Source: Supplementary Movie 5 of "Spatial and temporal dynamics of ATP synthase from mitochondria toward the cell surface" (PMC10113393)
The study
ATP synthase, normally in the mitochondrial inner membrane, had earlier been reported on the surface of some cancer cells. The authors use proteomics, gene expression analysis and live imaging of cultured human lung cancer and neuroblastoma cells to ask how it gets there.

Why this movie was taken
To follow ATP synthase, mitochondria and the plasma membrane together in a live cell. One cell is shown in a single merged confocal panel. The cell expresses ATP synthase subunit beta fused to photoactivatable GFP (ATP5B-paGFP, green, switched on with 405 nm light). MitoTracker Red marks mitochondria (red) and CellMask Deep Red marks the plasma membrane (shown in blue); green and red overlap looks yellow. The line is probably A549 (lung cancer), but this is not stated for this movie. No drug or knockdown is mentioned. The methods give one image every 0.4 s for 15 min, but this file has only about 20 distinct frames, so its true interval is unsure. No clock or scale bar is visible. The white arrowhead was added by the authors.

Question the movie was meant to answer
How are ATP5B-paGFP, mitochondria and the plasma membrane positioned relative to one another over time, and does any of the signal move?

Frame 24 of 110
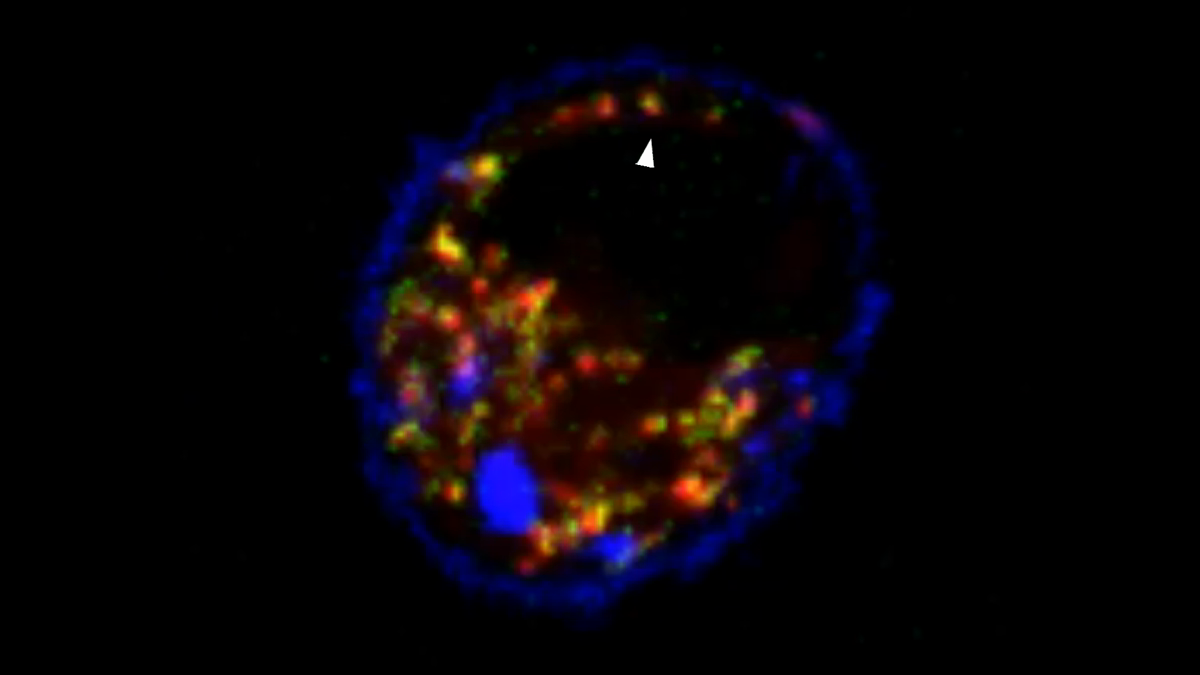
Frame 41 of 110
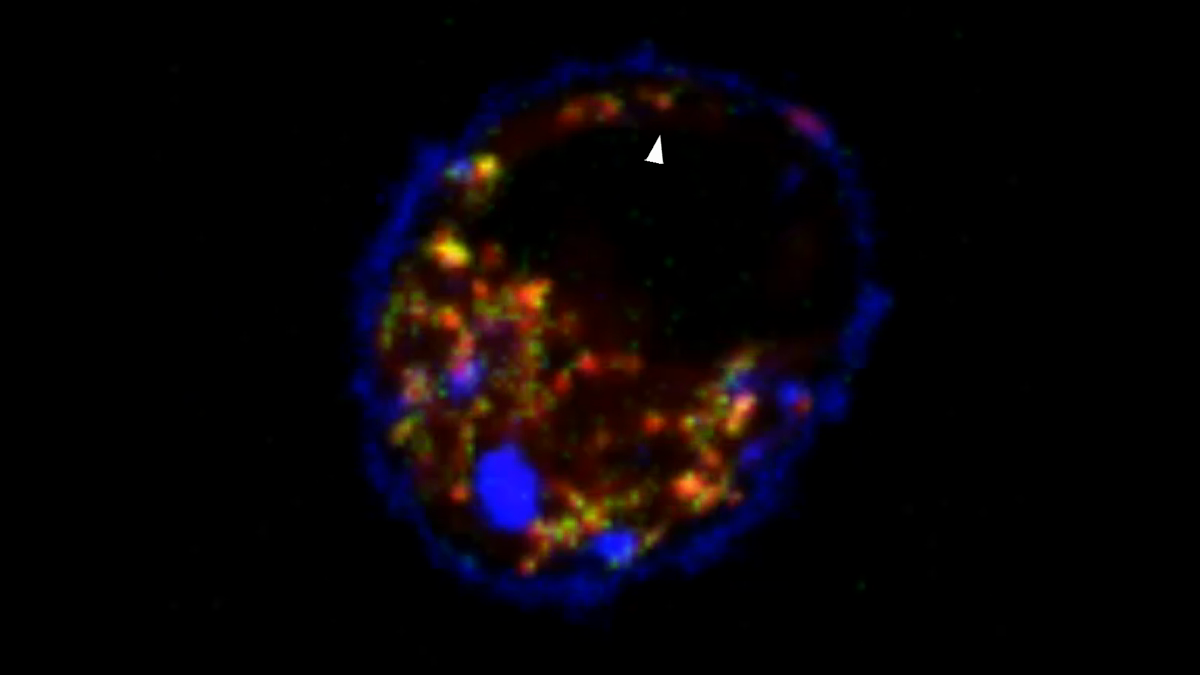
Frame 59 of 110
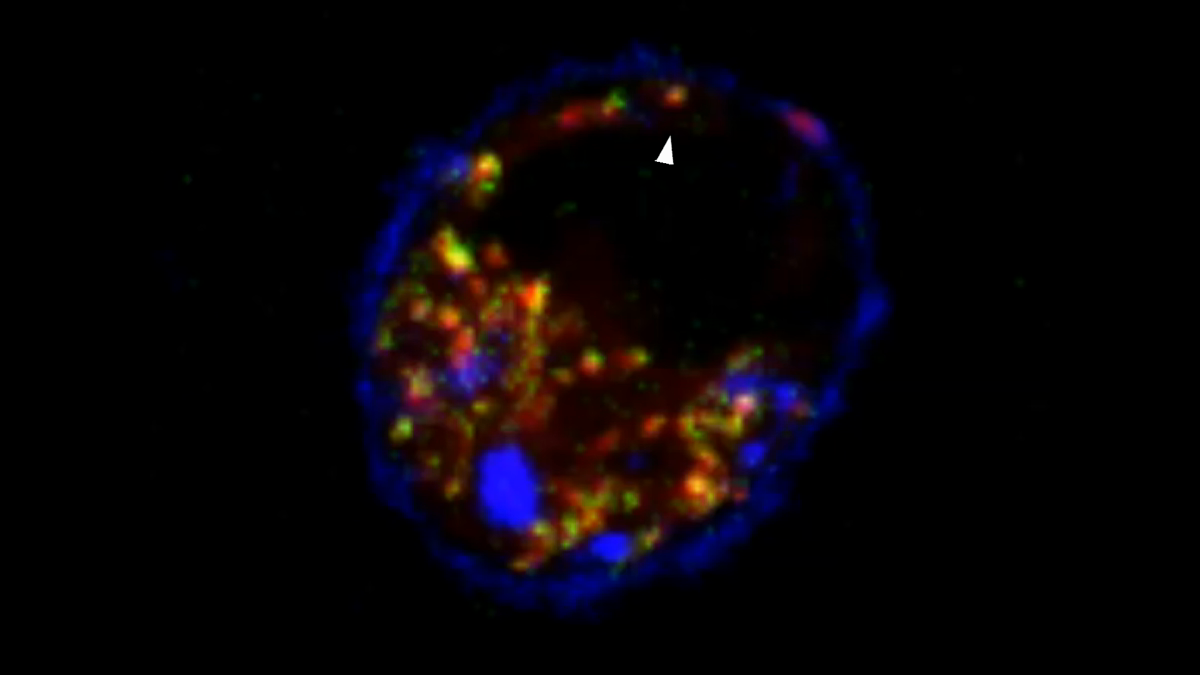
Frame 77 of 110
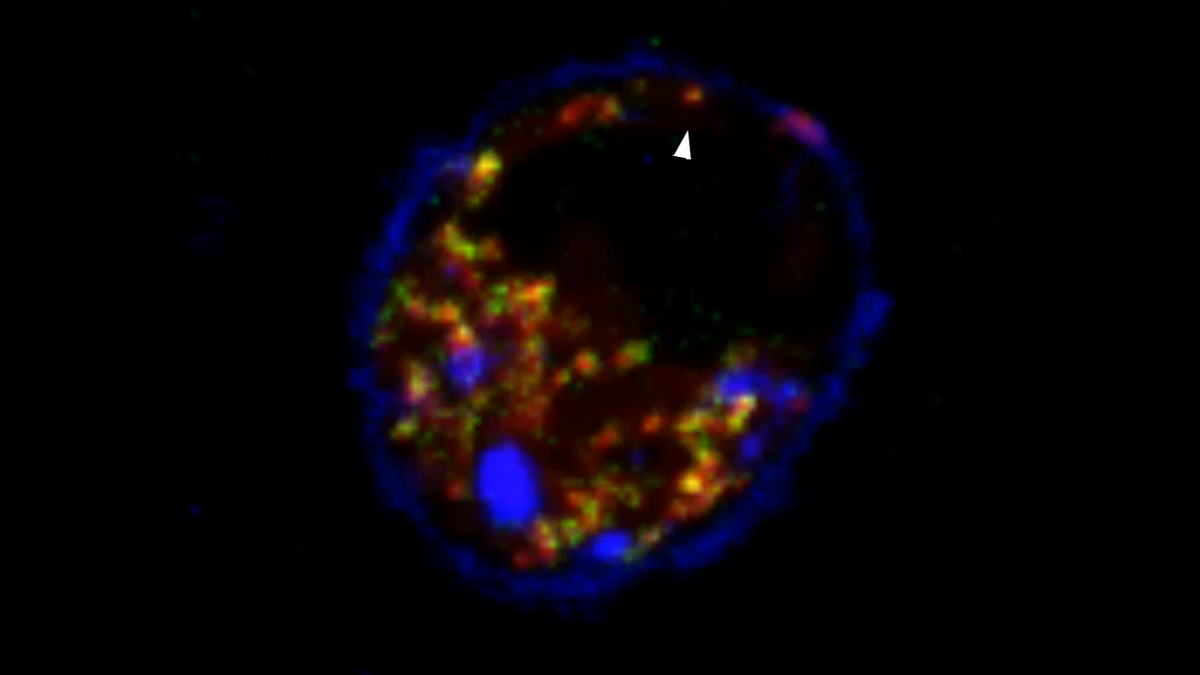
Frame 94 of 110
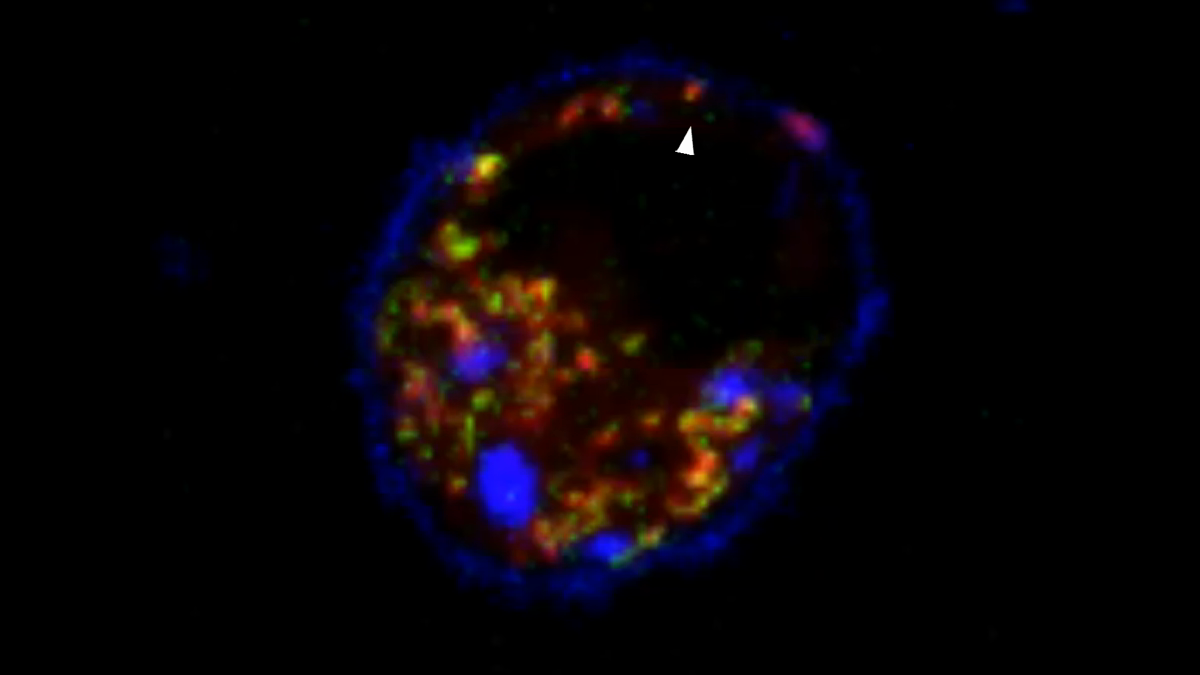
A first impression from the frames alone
One mitochondrion travels along the cell cortex with its ATP5B and ends against the plasma membrane. Seen: over three successive images (41, 59, 77) the marked piece shifts one way along the cell edge, with ATP5B-paGFP and MitoTracker together, while a neighbour in the same strip hardly moves. At frame 94 it turns outward and abuts the CellMask line. Known: motors carry mitochondria along microtubules, and actin or ER tethers can hold them at the cortex. Inference: the motion is mostly parallel to the membrane, so the cell may be moving mitochondria along a cortical track, with membrane contact following from narrow space rather than targeted delivery. The last approach rests on one recorded image.

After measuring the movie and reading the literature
One mitochondrion slides slowly toward the cell edge
In one cell, one author-marked mitochondrion carrying ATP synthase slides about a micrometre along the cell edge while steadily nearing the outer membrane; the authors already show the approach, and what moved it was not tested.

What cannot be tested comes first. This movie has no cytoskeletal label, drug, z-stack or full-rate data, so what moved the mitochondrion is unknown. The only opened movie with the same three labels, Movie 6, gives 0 of 11 comparable slides along the rim; three of its rim spots move inward as a group.

A mitochondrion delivering ATP synthase to the cell surface would have to come near the plasma membrane. The authors mark one in Movie 5. The first reader saw it run along the edge and reach the membrane only at the end, and suspected a cortical track.

The file holds only seven distinct images, with an arrowhead that glides between them. Matching to Fig. 2f suggests about 7 s per image (inference).

Over six images, one mitochondrion of three tracked in the strip slides 45 px, about 1.1 um, with green and red together. Its two neighbours hardly move and the membrane is still. The path is the same for linking distances of 20 to 55 px but is lost at 15 px. Its displacement is improbable given the steps of other spots (about 0.003 for any of 23 tracks), but its own steps in random directions would reach this distance in 1.2% of cases, which is not convincing once 23 tracks are considered.

The first reader's timing is wrong. The distance to the membrane falls at all five steps, from 41.6 to 14.6 px. Sideways motion along the curve would explain a fall only to about 34 px, and neighbours in the same narrow strip stay about 40 px away, so narrow space alone is a poor account. Against a clean run, distance rises slightly between frames 1 and 6, and the spot dims at frame 41 beside a faint second piece. At frame 94 it touches the membrane signal at confocal resolution, with centres about 0.35 um apart; contact is not shown.

The best explanation is one ordinary slow run (0.65), with a swap of mitochondria as chief rival (0.2). The speed, about 30 nm/s, lies within the paper's own range and near that of Myo19 on actin, so speed does not identify the track.

The source paper already reports the core event in text and Fig. 2f. Its model draws a microtubule leading straight to the membrane. What is left is the sideways component and two later images of one author-chosen mitochondrion: a caution for reading two-time-point profiles, not evidence for a cortical track.

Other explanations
1. Different mitochondria swapping through the focal plane: 0.2. For: about 7 s gaps, frame 41 dimming with a second piece, a spot near x=715 present in frames 6 and 24 and faint or gone at 41. Against: the alternative link needs a 50 px jump; a 55 px gate still gives the same path.
2. Undirected jostling of one mitochondrion: 0.12. For: own-step random-direction test p=0.012 before correction. Against: step sizes far above those of other tracks.
3. Drift or membrane movement: 0.03. Against: static membrane and neighbours.
Sub-readings of the best explanation, not separable: (a) first reader's cortical track with contact as a by-product of narrow space: slide exceeds approach and curvature alone would cut distance from 41.6 to 33.6 px, but most of the approach is its own outward motion and neighbours in the same strip stay about 40 px away; (b) authors' directed delivery: steady approach, but n=1 author-chosen and larger motion sideways.

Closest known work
PMC10113393 (opened; source) is the nearest: same cell, same co-movement and approach. Left as new: only the size of the sideways component and the two later, closer images, for one mitochondrion. PMC9065997 (opened, passages): Myo19 moves mitochondria on actin of demembraned cells at about 56 nm/s, runs about 0.4 um; similar speed, different system. Search abstracts only, not opened: PMC6829665 (Mcp5 cortical anchoring in fission yeast), PMC11883241 (yeast mitochondria-ER-cortex anchor), PMC5870350 (Miro with microtubule and actin motors), PMC10272197 (ectopic ATP synthase and vesicles).

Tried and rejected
Drift, membrane movement and arrowhead illusion as causes: rejected. Nearest-blue-pixel distance: unreliable at frame 75 from blue bleed inside the spot, replaced by ridge fit. Half-maximum gap: unreliable in several images. Linking in the dense cluster: untrustworthy; the next largest net shift, 30.1 px, lies there. Fission at frame 41: one image, not claimed. Repeat in Movie 6: not found.

